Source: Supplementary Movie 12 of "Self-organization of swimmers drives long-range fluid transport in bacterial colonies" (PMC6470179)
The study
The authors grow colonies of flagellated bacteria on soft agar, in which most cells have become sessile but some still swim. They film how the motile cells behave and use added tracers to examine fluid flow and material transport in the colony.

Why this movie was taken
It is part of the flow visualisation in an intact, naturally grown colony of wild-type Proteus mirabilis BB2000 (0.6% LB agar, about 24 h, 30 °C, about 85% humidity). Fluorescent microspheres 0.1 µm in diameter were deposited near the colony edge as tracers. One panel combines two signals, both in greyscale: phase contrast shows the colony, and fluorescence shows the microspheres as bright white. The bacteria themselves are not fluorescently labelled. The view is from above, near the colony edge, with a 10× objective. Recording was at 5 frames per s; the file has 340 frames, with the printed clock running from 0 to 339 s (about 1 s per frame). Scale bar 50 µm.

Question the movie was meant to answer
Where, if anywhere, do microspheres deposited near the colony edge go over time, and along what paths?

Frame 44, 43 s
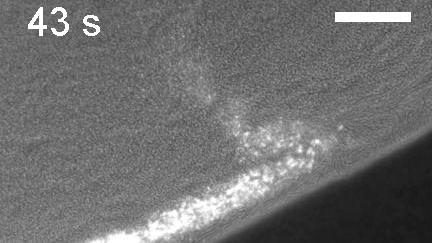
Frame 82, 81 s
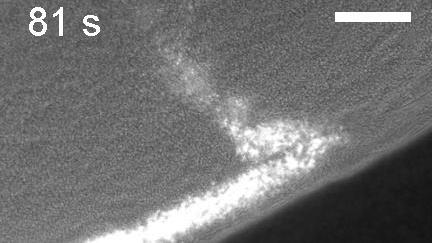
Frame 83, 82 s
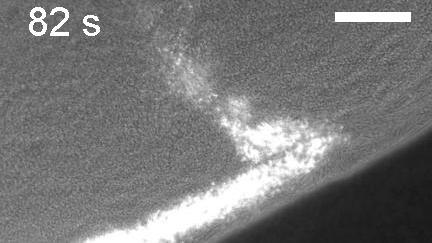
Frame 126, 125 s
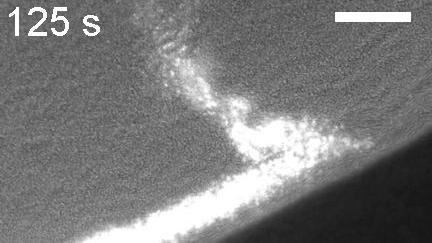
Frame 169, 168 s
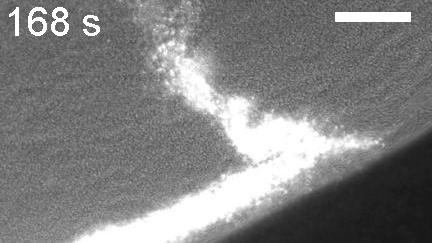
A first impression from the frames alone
Edge current makes a near-hairpin turn inward at an otherwise unremarkable stretch of margin. Frames: beads fill a lane about 20 µm wide along the margin, stop continuing along it, load an arm just inside its far end, then go inward through a neck from about 20 s. The course holds to 339 s. The margin is smooth at the turn, and no crack or wall shows in phase contrast. Knowledge: free diffusion of 0.1 µm beads cannot cover about 70 µm in about 20 s. Inference: something unseen diverts the stream, such as a conduit mouth, a plug of packed cells or an opposing edge stream. An edge-to-interior link would let edge material reach the colony centre.

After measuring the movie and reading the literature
Edge stream turns into a known colony crack
In one film of one colony, tiny beads carried along the rim turn inward where the authors already show a crack-like channel; the slanted mouth, and how few beads carry on along the rim, are visible in their figure but not discussed.

What could not be tested comes first. Beads at about 30 µm/s would jump some 45 pixels between frames, so no bead was followed through the turn; flow and its driving force are inferred. Everything below rests on one turn in one movie.

A P. mirabilis colony is ringed by two bands of swimming cells, and in the inner band fluid runs counter-clockwise round the colony. Here beads enter at lower left on that stream and leave the margin at one spot.

The diversion is real. The lane lies 24-30 µm inside a straight, steady margin. Beads appear in order in the lane, a pocket, a neck and an inward plume, at frames 4, 7, 16 and 24. In frames 41-81 the rim signal falls to nothing within about 30 µm of the turn. Later a spur creeps on at roughly 0.15-0.2 µm/s, and a few single beads appear beyond it. So the lane does not strictly stop, it nearly stops. Most visible beads are lodged in place, so an empty ring is not proof of no flow.

The shape needs correcting. The conduit leaves at about 105° to the margin and the pocket slants back upstream at about 161°. Beads cross from lane to pocket some 25 µm before the far end, which fills later. It is a slanted junction with the corner cut, not a hairpin round the tip.

The cause is largely known. The authors label the structure a crack-like conduit, and Fig. 4e-h is this movie. Stills show no crack, and brightness gives no hint of one, but texture along the later conduit changes faster before beads reach the neck and plume than along nearly all of 274 overlapping shifted copies; bright patches off the conduit make this suggestive only. Supplementary Fig. 6A shows one other crack whose foot splits at the ring, which fits a slanted mouth. The reader's 'conduit mouth' is supported; 'plug' and 'opposing stream' are not needed.

What the paper leaves unsaid is how few beads carry on. Movie 11 shows beads continuing round the rim. Fig. 5f shows a similar end when the outer ring is stopped, so I tested for a jam: outer-ring texture past the turn changes at least as fast as upstream (lag-10 correlation 0.16-0.17 against 0.46-0.51). That speaks against a full jam, though not against slower or disordered cells. Bead lodging remains possible.

Nearest papers are the source itself and, for beads entering colony channels, an E. coli study that cites it.

Verdict: a true observation, shown and explained in the source. Mouth angle and near-total loss are unreported details, n = 1.

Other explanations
1. Jammed outer ring just past the turn halts the rim flow. For: Fig. 5f, where stopping the outer ring piles up beads and empties the ring downstream, looks similar. Test now run: texture in the outer strip past the turn is not more static than upstream; lag-10 correlation in frames 1-14 is 0.16-0.17 at s = 110-140 µm against 0.46-0.51 at s = 0-38 µm, and 0.28-0.31 against 0.46-0.48 in frames 40-80. This goes against a full jam. It cannot exclude moving but disordered or slower cells, and the margin halo raises all values. About 10% as a contributor.
2. Opposing or disordered stream past the turn. Texture tilted 17-32° in places, but about +27° is the image horizontal, so possible bias. About 10%.
3. Beads lodge before going further. For: sticking, slow creep of the spur, dense front with sparse beads ahead in Movie 11. Against: the plume fills over a similar distance within tens of seconds. About 25% as a contributor.
4. Deposition scar, drift, focus, saturation. Against: ordered filling while unsaturated, fixed margin; peaks in the pocket at frames 1-3 (4) do not exceed controls (6), though faint beads there cannot be excluded. About 3%.
5. Free diffusion: neck to plume, about 40 µm in about 8 s along one path. About 1%.

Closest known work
PMC6470179 (source; opened) is the nearest: same movie, conduit and inward transport reported. Left as new: only the slanted mouth and the steep loss of beads along the rim, n = 1.
PMC7490401 (E. coli intra-colony channels; opened, keyword passages): 200 nm beads enter channels about 15 µm wide linking centre and edge; cites this P. mirabilis case and says the conduits themselves were not resolved. Differs: no rim stream or turn in the passages read.
PMC9633063 (P. aeruginosa canals; opened, keyword passages): self-organised open channels, fast flow, splitting; classes the 2019 conduits as closed and short. Differs: non-flagellated strains, other driving force.
PMC9629828, PMC9568850, PMC3248392: search results only, not opened.

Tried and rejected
Brightness dip at the crack before beads: none. Whole-frame lag-correlation maps: dominated by margin halo and lodged beads. Flicker map: brighter in the rings than the interior in Movie 1, but in this movie the ring is masked by halo and early beads. Transient-bead map in frames 41-110 is partly saturation flicker. First outer-ring test downstream failed (strip off frame); rerun with valid strips. Texture orientation: weak, possible image-horizontal bias. Late margin shape: spoiled by glare.

